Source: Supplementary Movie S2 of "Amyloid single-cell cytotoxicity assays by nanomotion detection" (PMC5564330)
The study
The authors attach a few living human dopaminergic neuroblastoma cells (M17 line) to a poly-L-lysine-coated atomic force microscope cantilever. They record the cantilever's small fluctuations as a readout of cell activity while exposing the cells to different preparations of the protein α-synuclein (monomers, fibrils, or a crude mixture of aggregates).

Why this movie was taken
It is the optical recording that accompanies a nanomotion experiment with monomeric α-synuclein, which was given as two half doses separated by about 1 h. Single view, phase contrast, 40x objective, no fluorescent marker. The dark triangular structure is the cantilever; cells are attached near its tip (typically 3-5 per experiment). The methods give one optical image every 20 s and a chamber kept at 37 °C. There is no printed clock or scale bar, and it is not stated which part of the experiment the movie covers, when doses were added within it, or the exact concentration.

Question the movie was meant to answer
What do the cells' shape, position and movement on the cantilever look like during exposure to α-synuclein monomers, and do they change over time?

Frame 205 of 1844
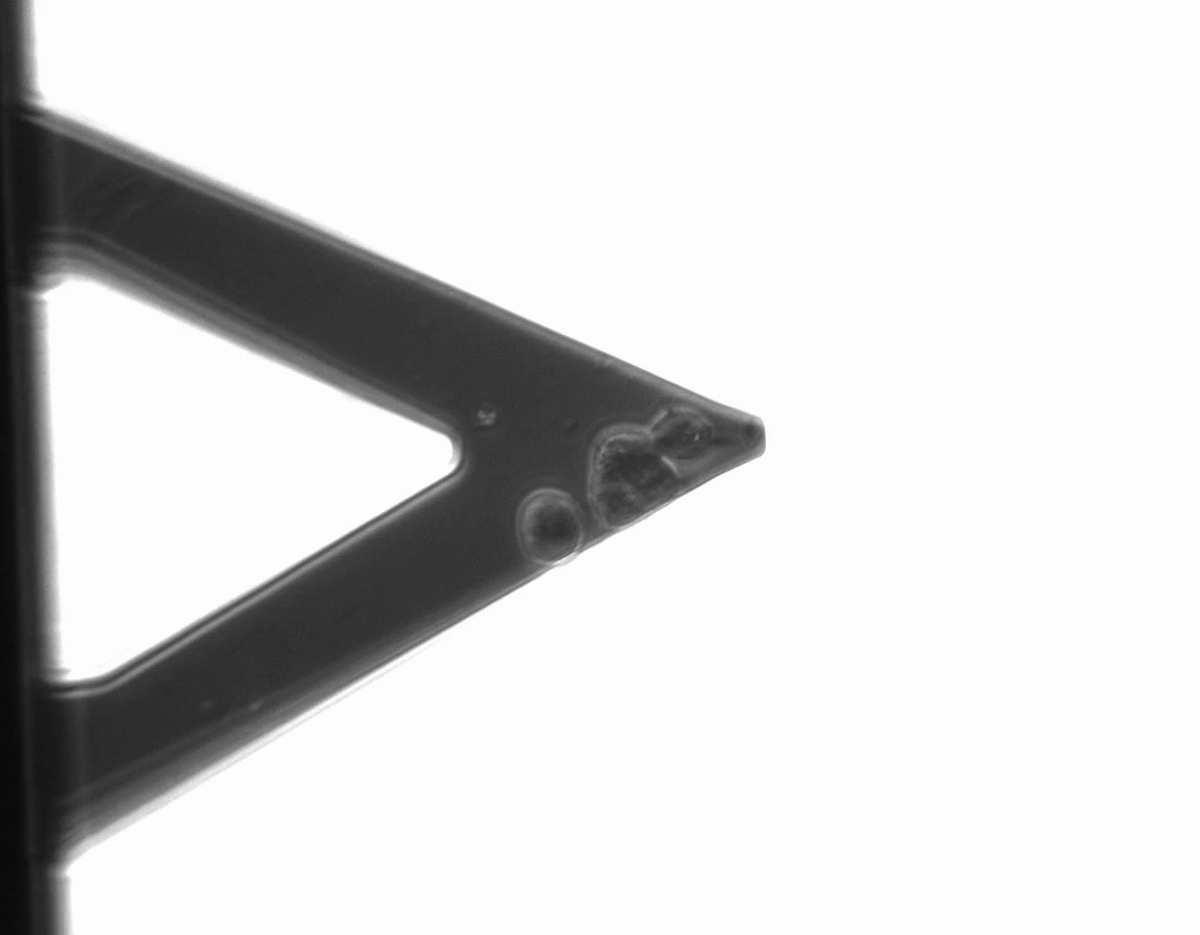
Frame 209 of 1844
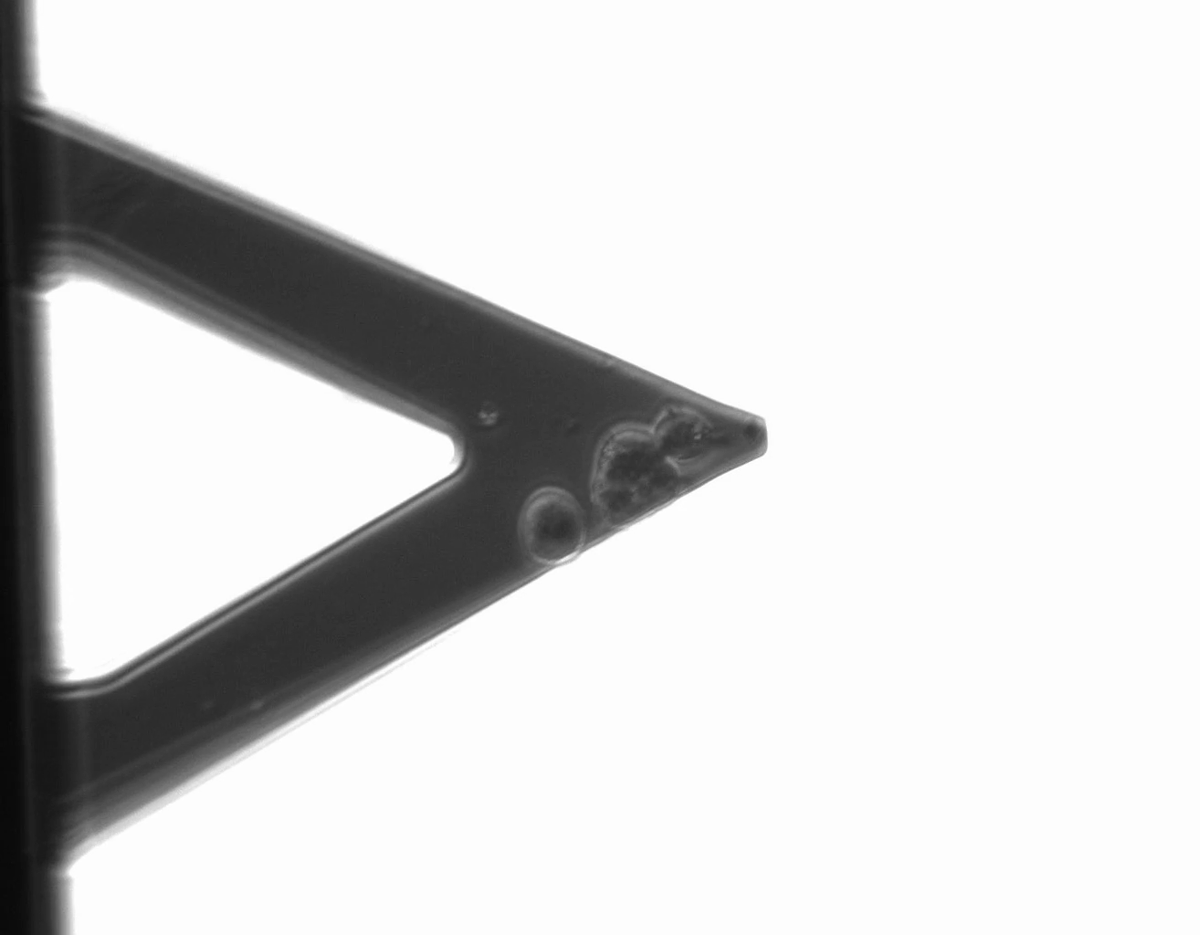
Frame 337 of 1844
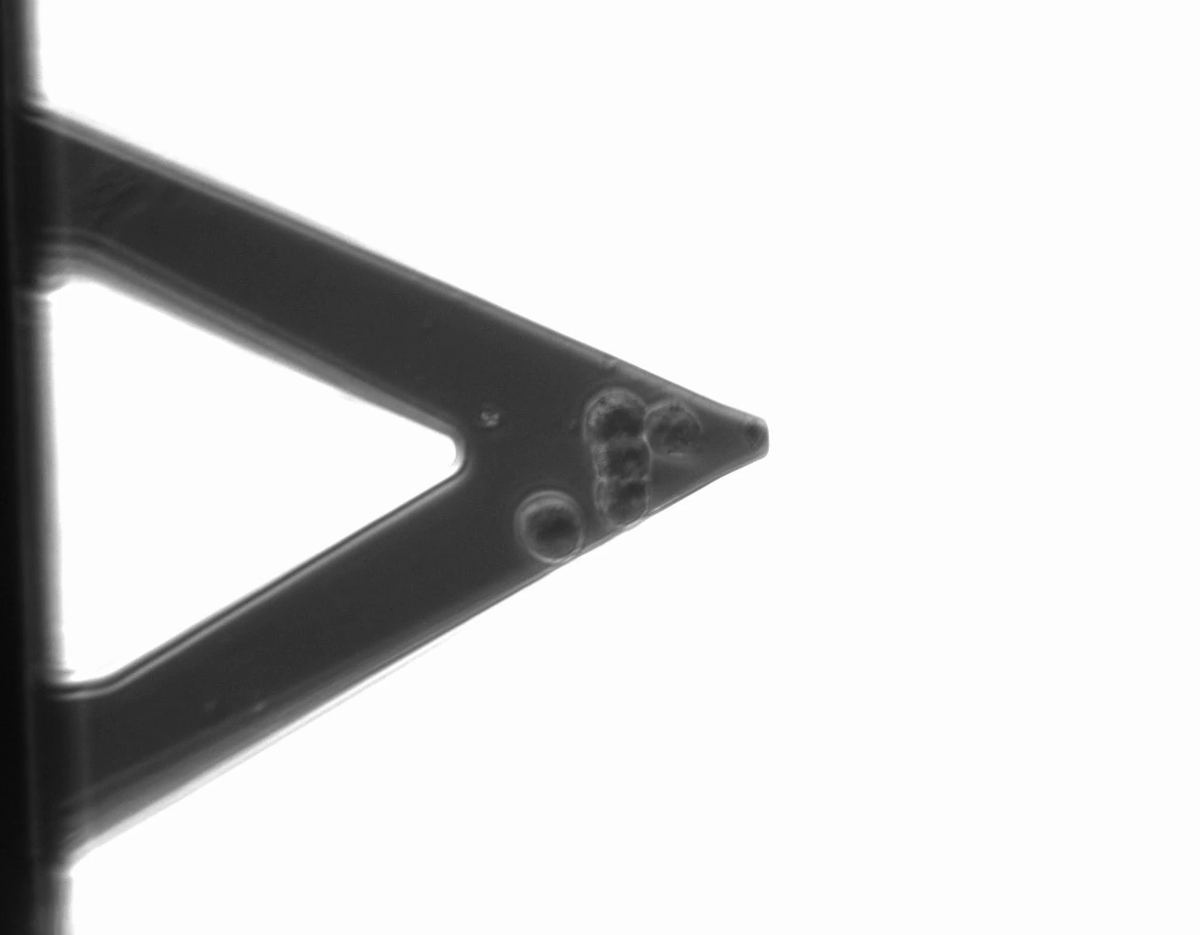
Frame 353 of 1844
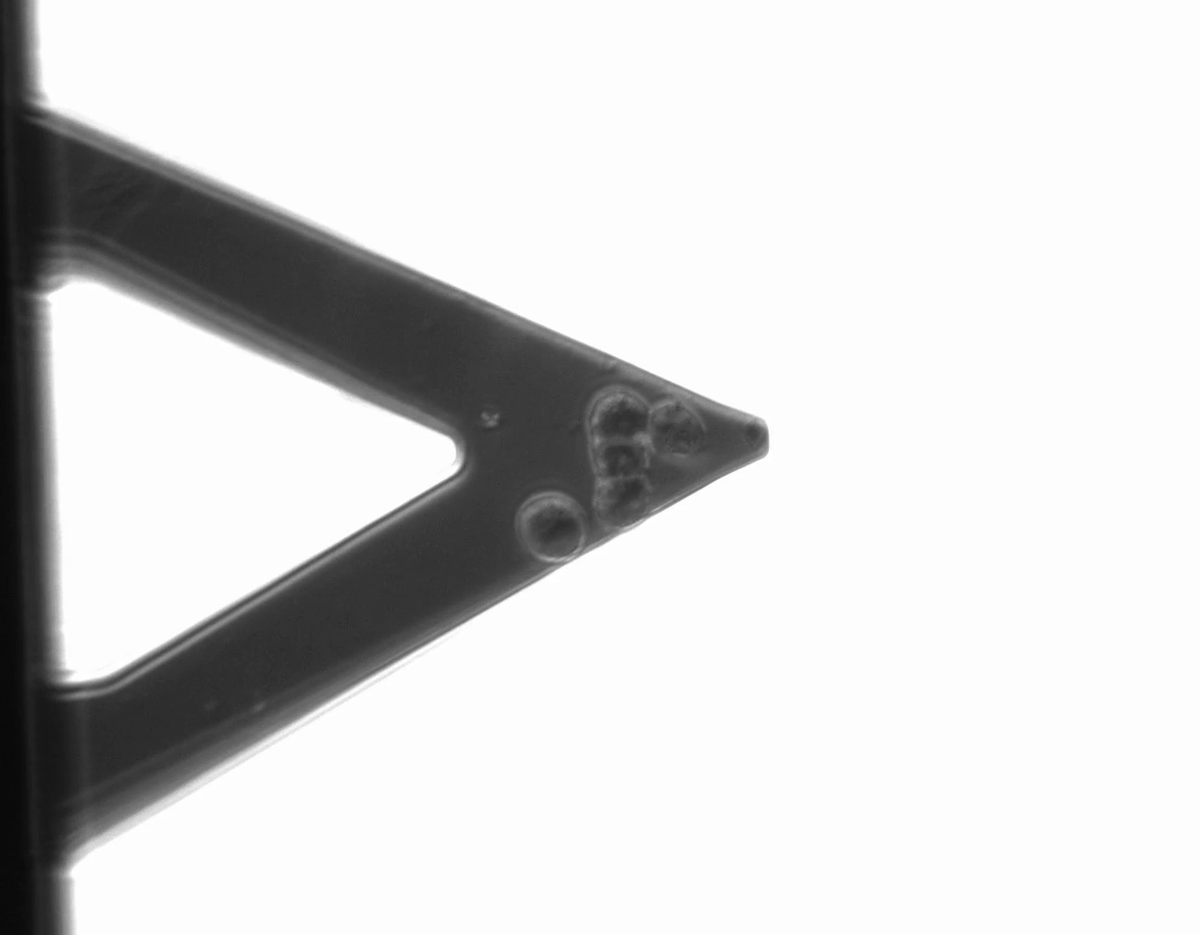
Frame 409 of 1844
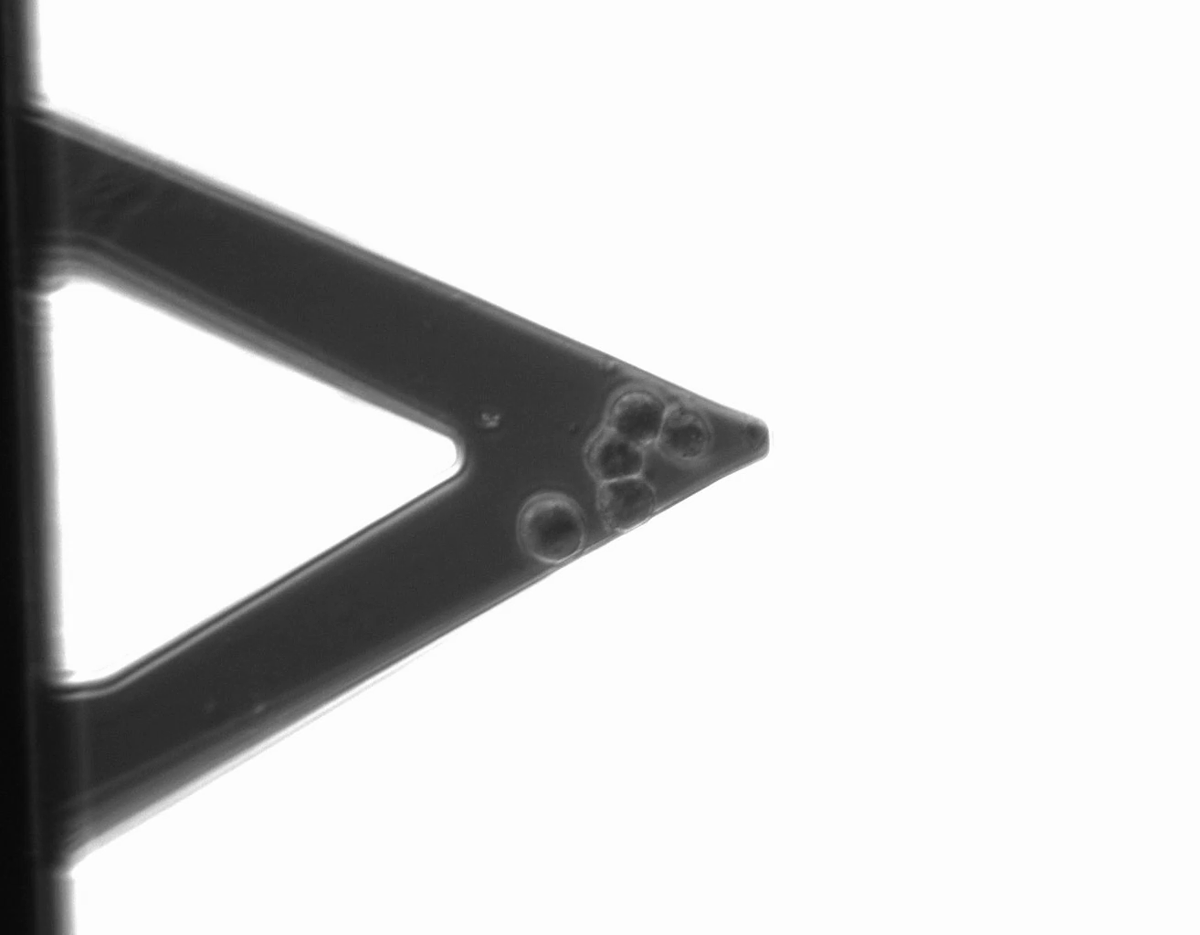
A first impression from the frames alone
Joined, partly spread cells turn into separate domed bodies and do not spread again. Seen: up to about frame 205 the clustered cells form an angular, partly flattened mass pressed against the apex cell. By frames 316-337 three distinct bodies stand in a column, and by frame 425 all are rounded. The early state does not return over roughly 1400 later frames. The notes record whole-assembly jumps near frames 205-209 and 409-425, about 68 min apart at the nominal interval and close to the stated dose spacing. Inference: monomer could disturb adhesion or raise cortical tension. A medium addition could instead cause lasting rounding through temperature, pH, osmolarity or shear. The apex cell had begun to gather back before the first jump, so a dose cannot explain the whole change. The one-way character contrasts with the reversible spreading before it and is the clearest state change in the movie.

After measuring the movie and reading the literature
Clumped nerve-like cells draw apart into domes
On one microscope lever, four of five neuroblastoma cells flattened together and then drew apart into separate rounded bodies over about 70 minutes; the cell group in the one untreated movie made a similar change, hours later, so the added protein is not needed for it.

The cause cannot be tested here: there is no injection log, no buffer-only injection, and one lever per condition. What follows is a description and a comparison.

In S2, 4 of 5 cells change: a cluster of three and the apex cell. The fifth is round throughout. In frames 53-205 the cluster is one angular mass against the apex cell. A slit opens at about 225-241, three bodies stand in a column by 317-341, and a notched chain remains by 389-425. Hand outlines by one unblinded reader put cluster solidity at 0.98 before and 0.81 after. Focus and lever position drift substantially, but the lone cell beside the cluster keeps its shape, so drift alone does not explain the notching.

Two parts of the description need correcting. Loss of spread area is not confirmed: 5149 px2 at frame 205 and 5255 at 425, with about 20% outline scatter. And the joined state was not the start: three bodies were visible at frames 1-9. The cells joined, then separated. This is mostly one-way, with partial re-merging near 741-1001.

The most telling evidence is S1, captioned as cells in buffer. By eye, its cell group flattens and joins, then separates at about 889-1121 into domes that persist. So in 1 of 1 untreated movies this happens without monomer. S3 never forms such a mass (0 of 4 cells) and cannot test it.

Several results go against a purely spontaneous reading. The S2 slit follows the first lever jump (205-209) by about 5-10 min, and notching deepens from 0.89 to 0.81 across the second (409-413). These jumps are 68 min apart and fit the dosing protocol. S1 separates hours later, its isolated cell stays spread, and small lever steps occur during its separation. Against the injection reading, 337-345 and 913-921 are also disturbances, so the pairing is a choice. A non-specific injection effect is therefore a serious rival. A monomer-specific one has only timing in its favour; a review reports the opposite direction in neurons.

The paper says S2 showed no variation in cell motility and does not describe this change. All five main figures were opened and none shows it; supplementary figure images could not be seen. Image change does not fall across the event, although it falls late and is not focus-corrected, so the motility statement is not contradicted.

Best reading, inferred: cohesive cells on a polylysine lever flatten and then round up. The nearest opened paper describes aggregate compaction on polylysine gels. The result is a caution for reading lever movies, limited to these two levers.

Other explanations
(a) Non-specific effect of an injection or disturbance: about 0.24. FOR: two jumps 68 min apart fit 1 h stabilisation, half dose, 1 h, half dose; the first precedes the slit and the second coincides with deeper notching. AGAINST: no injection log; 337-345 and 913-921 are also disturbances, so the pairing is a choice; authors report pre-warmed media and flow below 8 microlitres/s. (b) Monomer-specific effect on adhesion or tension: about 0.1. FOR: the same timing, and earlier onset than S1. AGAINST: S1 does it without monomer; authors report no measurable effect of the first dose on the nanomotion signal; tagged monomer did not localise to cells; a review reports that high extracellular alpha-synuclein increases lamellipodia and filopodia in hippocampal neurons, the opposite direction but other cells. These two rivals cannot be separated here. (c) Focus or drift making one mass look like three: about 0.03. FOR: focus recovers and drift reverses near frame 200. AGAINST: outline notches and positions change while the adjacent solitary cell keeps its shape. (d) Division or death: about 0.03. AGAINST: three bodies at frame 1 and image change continues to the end.

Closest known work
Nearest opened: PMC7001941 (passages): glioma cells on PEG gels with or without poly-L-lysine aggregate, and aggregates then compact with falling projected area. Same: cohesion competing with polylysine adhesion. Differs: soft gels, large populations, compaction rather than separation into domes. PMC7434970 (review, passages): extracellular alpha-synuclein at high concentration adds lamellipodia and filopodia in hippocampal neurons; same protein, opposite direction. Listing only, not opened: PMC6369430 (spreading kinetics), PMC4223027 (coatings and weak adherence), PMC7388971 (nanomotion review). LEFT AS NEW: only a description of one S2 event (4 of 5 cells) and a similar S1 event. Five searches found no paper on exactly this; a sixth, on extracellular alpha-synuclein and actin in neuroblastoma, was not run because calls ran out.

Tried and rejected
Automatic gradient segmentation caught halos only. Halo contrast as a doming index was rejected for focus drift. Whole-frame phase correlation gave jumps not present in edge tracking. Tip-edge tracking returned no values. S1 contrast did not show its visible separation (about 5.6 before, 5.9-6.0 during), so it is uninformative. Hand outlines were made for S2 only.

